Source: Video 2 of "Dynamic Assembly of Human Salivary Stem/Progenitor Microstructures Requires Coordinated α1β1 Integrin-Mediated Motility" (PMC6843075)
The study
The authors take human salivary stem/progenitor cells from healthy parotid gland tissue of surgery patients, embed them as single cells in a soft, protein-free hyaluronate-based hydrogel, and follow how they form multicellular microstructures. They study the basement membrane the cells secrete and the role of integrins.

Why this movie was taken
It is part of the basic description of live microstructures in the gel. It is a single-panel, greyscale brightfield time-lapse with no fluorescent marker, taken at 37°C. No integrin knockdown or blocking treatment is mentioned for it. Most live tracking began 6 to 16 days after embedding; the exact day and donor here are not stated. The printed clock runs from 00:00 to 01:22 h over 83 frames, which fits about 1 min per frame (the methods give 5 min for the recordings they measured). Scale bar 20 µm; the field is about 84 µm wide.

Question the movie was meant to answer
How do the microstructures and the cells in them behave over time in the hydrogel?

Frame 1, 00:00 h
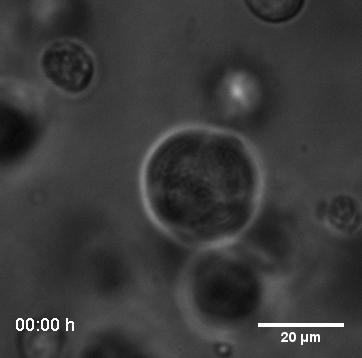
Human salivary stem/progenitor cells are growing here as small three-dimensional microstructures in a soft hyaluronate gel. Each cell was embedded alone, so a multicellular microstructure probably arose mainly by division, with daughters held together by cell-cell adhesion. The gel brings no matrix protein of its own, so the cells must secrete their own basement membrane. In other epithelia, integrins grip the laminin and collagen IV of such a layer and link it to actomyosin, letting cells polarise, pull and sometimes circulate together. Following an apparently unperturbed microstructure for 82 minutes tests whether its cells sit still or move, and whether it moves as a whole.

At the start, the central microstructure is compact and nearly spherical, about 25 µm across, enough for several cells if the granular bodies of 10–12 µm nearby are single cells. Its smooth outline suggests cohesive cells under surface tension, while a shallow notch on its upper side may mark where two cells meet. No lumen or protrusion is evident. The bright rim is largely refraction at the edge, so it cannot show basement membrane. A smaller, out-of-focus body lies beside it, possibly at another depth, so contact is unproven. One frame cannot reveal motion.

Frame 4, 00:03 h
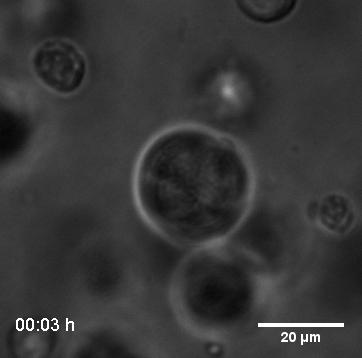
The cells of the central microstructure are turning clockwise together within the gel, while the microstructure as a whole stays in place. Over three minutes the interior sweeps by about 14°, close to 4.5° per minute, which would carry the cells at the surface at nearly 1 µm per minute. Near and far flanks, upper side and base all turn by much the same angle, and the shallow notch on the upper surface advances the same way. This fits one body spinning better than a single boundary cell sliding or reshaping, although the small rounded contour now visible at the notch could still be a local change. The granular cells nearby do not turn, so the motion belongs to this microstructure. It does not migrate: it and its neighbours shift together by about 2 µm, which is drift of the sample or stage.

The near-spherical outline holds, so its cells remain cohesive. In other epithelia, cells of small rounded structures rotate together; human mammary alveoli do so at up to 1 µm per minute (PMC10903482), and kidney epithelial cysts without E-cadherin fail to rotate (PMC12714399). Coordinated crawling on secreted basement membrane through integrins is a plausible motor here, but unlabelled brightfield cannot show it.

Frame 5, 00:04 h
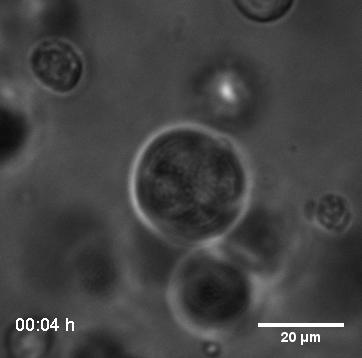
The cells of the central microstructure keep turning clockwise together during this minute, by about 3–4°, somewhat slower than the pace just before. Once the shared drift of roughly 0.7 µm, which carries the neighbouring cells along too, is discounted, every quadrant of the interior shifts in the same sense, so the turn is shared between cells rather than confined to the notch. At the surface this amounts to under 1 µm of travel, which is easy to miss from the small contour at the notch alone, since that hardly changes place.

The outline stays round, so the cells remain cohesive while they circulate. Brighter illumination and a slight focus change probably sharpen the interior texture and the adjoining body, so neither should be read as cell rearrangement. That body now looks like another smooth, rounded structure, but contact remains unproven because their bright edges could simply overlap.

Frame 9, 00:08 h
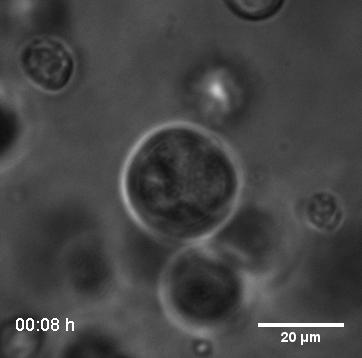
The cells of the central microstructure continue to circulate clockwise as one body, at roughly 3° per minute. Over four minutes the pale patch near one flank, the dark crescent that becomes defined along its inner side, and the dark material at the base all advance by about 12–13° around the body's centre. Because features on opposite sides move by nearly equal angles, the cells are turning together rather than sliding past one another. A second, shallower dip in the outline on the far upper flank moves the same way, so the surface is carried round with the interior.

The small contour at the notch is the exception: it fades and settles near one place on the upper flank. It may therefore be a fixed feature against the gel rather than a cell border, or simply an optical edge. The crescent grows darker as it travels, so some material is probably also moving in depth, or focus is changing slightly.

The outline stays round, only about 2% narrower, so cohesion persists; the roughly 2 µm shift is again shared drift, not migration.

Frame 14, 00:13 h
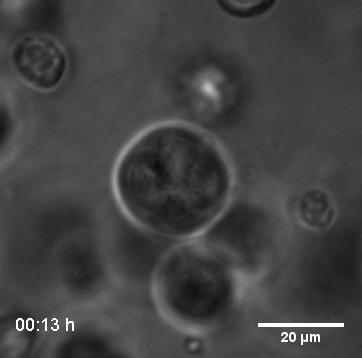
The circulation of the central microstructure slows and then briefly stalls. Its interior turns a further 8° or so clockwise over five minutes, nearly all of it by 00:11, and hardly at all in the last two minutes. The pale patch on one flank and its dark crescent still rise a little, and the dark material at the base and on the opposite side moves by a similar small angle, so the cells slow together rather than one by one. A shallow dip in the surface on the far upper flank also advances by only about 10°, so surface and interior slow as one.

A shared slowing fits cells whose collective crawling falters for a few minutes, or a body whose rotation axis is tipping so that less of the turn lies in the focal plane. The patch also fades as it moves, which would suit movement in depth. Nothing here reports traction, so the cause is open.

The small contour on the upper flank stays put, and probably no longer marks a moving cell border. The round outline implies that cohesion persists, and the 2 µm displacement is again shared drift rather than migration.

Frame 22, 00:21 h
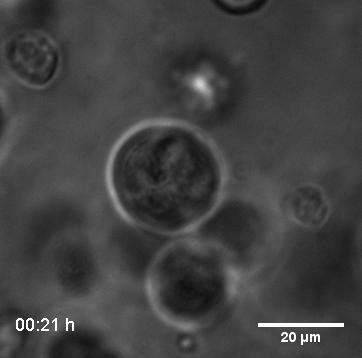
The cells of the central microstructure resume their clockwise circulation after the brief stall, picking up from about 00:14. They now turn unequally: the side facing away from the adjoining granular cell and the upper part advance by roughly 23° in eight minutes, the base by about 15°, and the opposite flank by less than 10°. Several interior features also move toward the centre as they turn, such as the dark spot above and beside it. A rigid body spinning about a tilted axis would show this mixture of turning and sideways travel, but neighbouring cells moving at different speeds could too.

The surface travels with the interior. A shallow dip on the far upper flank swings round to the top by roughly 40° and deepens slightly, so the outer cells are not standing still over moving inner ones. In the last two or three minutes a dark cleft becomes distinct, running from this flattened stretch of surface to the centre. It is possibly an interface between two cells, since a groove in the outline where a cleft meets it is what a cell-cell boundary would make; a nuclear edge or slight refocusing remains possible. No lumen can be inferred.

The microstructure stays cohesive, and its 2 µm shift is again shared drift, not migration.

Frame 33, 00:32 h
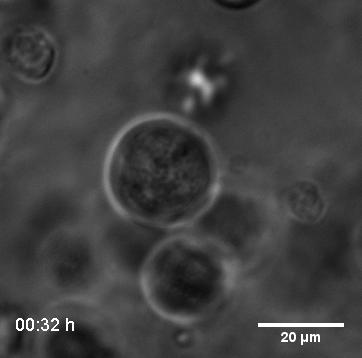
The cells inside the central microstructure circulate clockwise at their clearest. The dark cleft that reached toward the upper surface sweeps about 40–50° around the body's centre in eleven minutes, at some 5–6° per minute until about 00:26 and about half that afterwards. Its sustained travel means it is a real structure, perhaps a cell-cell interface or nuclear edge, rather than a product of refocusing. The shallow dip in the outline that the cleft meets moves round with it by about 25–30°, which favours a boundary between two cells and shows that the surface turns too. Dark material at the base and the flank opposite also turn clockwise, by roughly 20–35°, so the motion is shared but still unequal.

The cleft shortens into a compact dark spot near the flank while the centre becomes mottled, so its cells are probably also moving in depth, as tilted rotation or sliding past neighbours would allow. A bright point brightens on the lower flank's rim, but overlap with the neighbouring body could cause it. The outline stays round, so cohesion survives this traffic. It has narrowed by about 7% in diameter since the start, which the shifting focal plane or a not quite spherical body turning could explain. The body shows no migration beyond 1.5 µm of shared drift.

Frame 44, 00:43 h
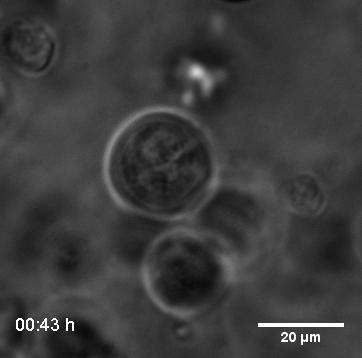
The cells inside the central microstructure keep circulating clockwise, and what looks like a border between them is coming into view. The dark spot near the upper flank moves around the body's centre by perhaps 20–30°, slower than before, while a pale region on the opposite side of the centre climbs in the matching direction. Over the last four or five minutes a straight, pale line forms beside the dark spot, lengthens from that flank to the centre and then shows short branches there. Its straightness and junction-like branching suggest taut cell-cell contacts meeting between several cells, supporting the multicellular reading. A new division furrow is less likely: no constriction or condensed chromosomes are seen.

Tilted rotation could bring these contacts into focus, although slight refocusing, also suggested by altered texture in neighbouring bodies, probably contributes. The fainter inner ring could likewise be optical, so it does not establish a separate outer layer. The unchanged round outline and size show that the cells move while remaining cohesive; the 1.5–2 µm displacement is shared drift.

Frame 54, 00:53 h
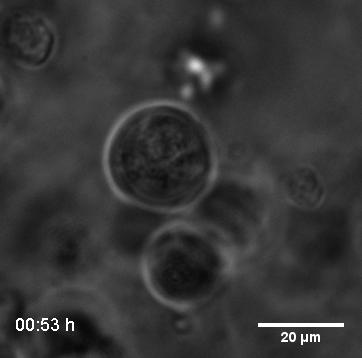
The cells of the central microstructure are still circulating clockwise, but more slowly. Relative to the body's centre, the pale line that probably marks a cell-cell contact pivots by only about 10–15° in ten minutes, and the rounded, granular region above it shifts a similar way. Dark material near the base hardly moves, so cells or depths still travel unequally.

The line persists throughout, which favours a real contact over a brief focus effect, and no furrow closes along it. Its inner end shortens and the small branches at the centre fade, while a faint pale streak appears near the upper opposite flank in the last few minutes. This fits cells carrying contacts through the focal plane, so the slowing may partly be motion redirected in depth rather than weaker traction. The granular region could be a nucleus or a whole cell; nothing here labels it.

The round outline and size hold, so the cells stay cohesive, and the roughly 1.7 µm displacement is again shared drift.

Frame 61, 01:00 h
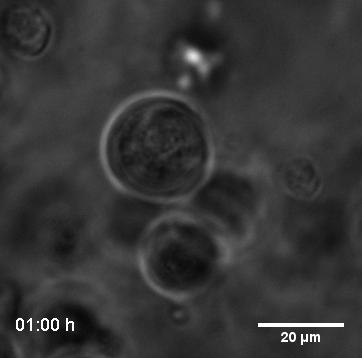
The cells of the central microstructure are still circulating clockwise, but slowly and unequally. The upper part and the far flank advance by about 8–12° over seven minutes, a little over 1° per minute, and the pale line that probably marks a cell-cell contact pivots by about 5°. The dark material near the base hardly moves. The earlier pace of about 4° per minute would have carried everything nearly 30°, so the turn has slowed several-fold without stopping.

A tilted rotation axis would leave one side almost still in the focal plane while the other moves, and the base also lies next to the smaller structure, which might hold it back; the frames do not separate these.

The line grows fainter in the last minutes, while the pale streak near the upper opposite flank becomes longer and more distinct, curving beside the rounded granular region. The streak and line may be two borders of one cell, with the granular region its nucleus, but nothing labels either. Motion in depth could bring one contact into view as the other leaves, although a slight focus change could do the same.

The round outline and steady size show that cohesion persists, and the roughly 2.5 µm displacement is shared drift.

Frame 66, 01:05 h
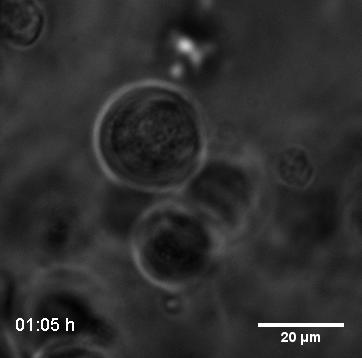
The cells of the central microstructure keep up their slow clockwise turn while the probable contact between them leaves view. Over five minutes the pale line pivots by about 5° around the body's centre, as it fades and breaks into short, granular pieces. The dark arc under the upper surface advances by about 5° and the far flank by about 6°, still close to 1° per minute. The dark material near the base weakens and does not follow, so the turn remains unequal across the body.

The contact is thus being carried round as it fades, and some tilting or movement in depth could take it out of the focal plane. The adjoining smaller structure also looks darker inside, however, so a slight focus change probably contributes. The contact's fading is therefore not evidence that the cells have separated or that the junction has been dismantled.

The microstructure stays round and the same size, as cohesive cells would keep it, and its roughly 3 µm displacement is shared with its neighbours, so it is not migrating.

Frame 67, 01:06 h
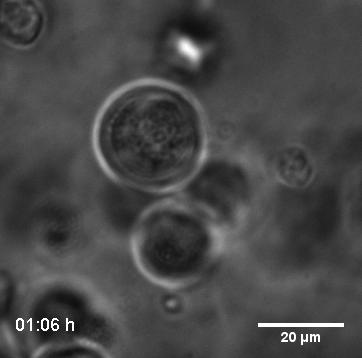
The cells of the central microstructure show no new rearrangement in this minute. The mottled granules near its centre, including a small ring-shaped one, and the dark arc under its upper surface shift by only about 1–2° clockwise, as the slow turn seen since about 01:00 would give.

The whole field brightens and refocuses at once, and the gel bodies at other depths change abruptly, so their new appearance is not cell behaviour. The central microstructure's inner ring sharpens in the same step, which suggests that it is at least partly optical and not a separate outer layer of cells or matrix. The probable cell-cell contact does not clearly return, but its earlier fading could owe more to focus than to cell movement. The round outline and steady size still fit a cohesive, non-migrating microstructure.

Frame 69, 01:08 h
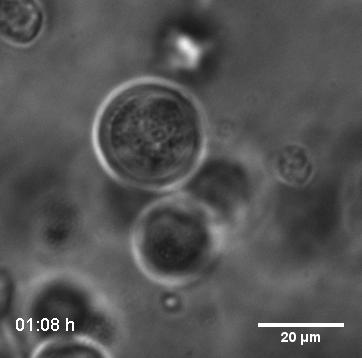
The cells of the central microstructure continue to turn slowly clockwise, by about 2° over these two minutes. The row of fine granules along the upper flank, the opposite flank and the dark region under the upper surface each advance by roughly 1.5–4°, while the dark material near the base stays where it is. At the surface this is only a few tenths of a micrometre per minute, so a glance would call it stillness, but its direction is the one seen throughout.

The fine granules also stay recognisable, so little is being carried through the focal plane at this pace. The cells therefore still circulate, perhaps with weaker or less coordinated traction than at the start, though unlabelled brightfield cannot show force. A pale granule below the centre becomes somewhat crisper, which continuing small focus changes could explain. The outline stays round, so cohesion persists, and the roughly 0.5 µm displacement is shared drift.

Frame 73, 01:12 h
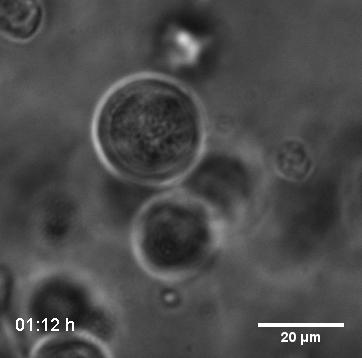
The cells of the central microstructure keep turning slowly clockwise, by about 4° in four minutes. The row of fine granules along the upper flank and the flank below it move round by about 5°, roughly 0.7 µm, while the dark material near the base advances by only about 2°. The turn thus runs at about a quarter of the pace of the fast phase and remains strongest on the side away from the base, as a tilted axis, or drag on the base, would allow.

The granular cytoplasm near the centre also changes: the small ring-shaped granule and the pale one below it lose definition almost where they sit, most clearly by 01:12. They lie close to the centre of rotation, so little travel is expected of them. Organelles or vesicles drifting in depth could blur them, but a faint speck just outside the microstructure and the nearby granular cell blur as well, so a slight focus change is the simpler cause. The round outline fits continued cohesion, and the roughly 1 µm displacement is shared drift.

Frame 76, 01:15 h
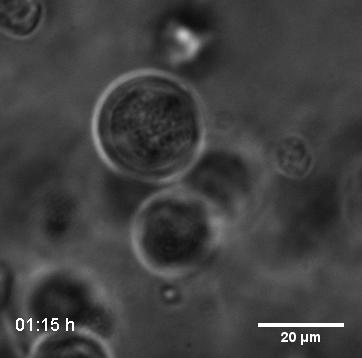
The cells of the central microstructure go on circulating slowly clockwise, again at close to 1° per minute. In three minutes the fine granules along the upper flank, the flank below them and the features under the upper surface advance by about 4°, while the dark material near the base keeps its place to within a degree. Since 01:06 the granules have travelled about 10°, some 1.4 µm, so what looks still from one minute to the next adds up to a steady turn.

The dark region under the upper flank and the granules on the flank below it gain some contrast as they move, which slight refocusing or small organelle movements could explain. Brightfield cannot say whether the slow pace reflects weaker traction, poorer coordination or an axis that now points partly out of the plane. The steady round outline suggests that cohesion does not depend on how fast the cells circulate, and the roughly 0.7 µm displacement is shared drift.

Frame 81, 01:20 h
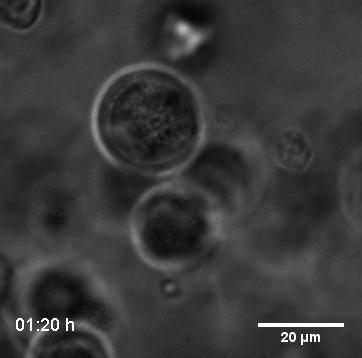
The cells of the central microstructure still turn clockwise, now at somewhat under 1° per minute. Over five minutes the far flank moves round by about 7° and the upper part by about 4°, while the base and the opposite flank hardly move. The dark region under the upper flank gradually condenses into a compact spot and travels with this turn by about 3°. From about 01:17 a second dark patch becomes distinct below the centre, with a faint pale band above it, and it drifts clockwise by about 4°.

Cells sliding or tilting in depth could bring nuclei, dense cytoplasm or a cell border into the focal plane like this. The texture of an adjoining body changes too, so focus probably contributes, and neither dark patch can be identified as a nucleus or a dividing cell. Nothing suggests that the circulation is speeding up again. The microstructure stays round and cohesive, and its 1.5 µm displacement is shared drift.

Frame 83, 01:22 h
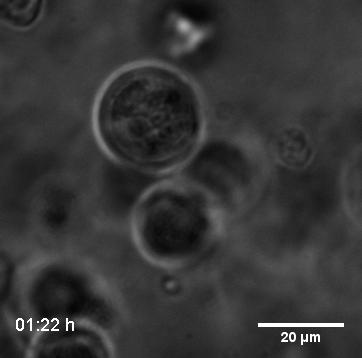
The cells of the central microstructure end the recording barely circulating, with about 1° of clockwise turning in the last two minutes. The compact dark spot near the upper flank, the far flank and the upper part each advance by 1–2°, where the fast phase would have carried them about 8°. The dark patch below the centre becomes rounder, with a clearer pale arc along its upper edge. It could be a nucleus or part of a cell coming into focus, but slight refocusing could do the same.

Over 82 minutes the interior of the microstructure turned clockwise by about 150° on average, more on the upper side and less at the base. Apart from a brief stall at 00:11–00:14 it kept turning, and its pace fell from about 4.5° per minute to well under 1°. It stayed round and cohesive and did not migrate; the last 0.6 µm shift is again shared drift. Integrin-based crawling on secreted basement membrane could drive such a spin, but brightfield tests neither the motor nor the cause of the slowing.

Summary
Human salivary stem/progenitor cells embedded singly in hyaluronate gel can build cohesive microstructures, probably by division, on basement membrane they secrete themselves. In other epithelia, small rounded structures rotate collectively: human mammary alveoli at up to 1 µm per minute (PMC10903482), while kidney cysts lacking E-cadherin fail to rotate (PMC12714399).

Here one near-spherical microstructure, about 25 µm across, spins clockwise throughout. It starts fastest, at about 4.5° per minute (nearly 1 µm per minute at the surface), and turns about 28° by 00:08 almost as a rigid body. It slows and briefly stalls (00:11–00:14), then speeds up again. A dark cleft, probably a cell-cell border, sweeps 40–50° between 00:21 and 00:32. The pace falls to about 2° per minute by 00:43, about 1° after 00:53 and under 1° at the end. In total the interior turns about 150° on average. Dips in the surface travel with it, while neighbouring cells do not turn.

The outline stays round and cohesive. Its apparent diameter falls by about 8%, mostly in the first 32 minutes, which focus drift or turning of a not quite spherical body could explain. The microstructure does not migrate: nearly all of its roughly 20 µm displacement is shared with its neighbours.

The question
For this microstructure the movie answers clearly: it stays in place and cohesive while its cells circulate clockwise together, keeping one direction for 82 minutes apart from a brief stall. The pace falls several-fold but never clearly reaches zero again after 00:14. Neither division, lumen formation, protrusion nor migration is evident.

After 00:14 the upper side turns faster than the base, so the axis may be tilted or cells may also slide past one another; the unlabelled nuclei and drifting focus do not separate these. One microstructure cannot show what is typical, and nothing here tests basement membrane or integrins.

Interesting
The spin slows from about 4.5° to under 1° per minute. I am confident of the slowing in the focal plane, but not of its cause: weaker traction, lost coordination, a tipping axis or a response to imaging are all possible. Three-dimensional imaging of labelled nuclei and actin over many hours, with integrin-β1 or myosin inhibited, would separate them.

Surface dips travel round with the interior, and one of them meets the dark cleft. This argues against inner cells sliding beneath a stationary outer cell layer; the slip probably lies between the cells and the surrounding matrix or gel. My confidence is moderate. Co-tracking membranes and labelled laminin, with beads in the gel, would show what slips against what.

Late in the movie the base, which lies next to a smaller structure, hardly turns. Contact might drag on it, or the axis may simply be tilted. My confidence in either is low. Z-stacks, and comparison with isolated microstructures, would test it.

The outline loses its notch and looks rounder and slightly smaller by the end, which could reflect compaction by junctional tension. My confidence is low because the focal plane drifted. Volume measurements from z-stacks, with E-cadherin or myosin perturbed, would test it.

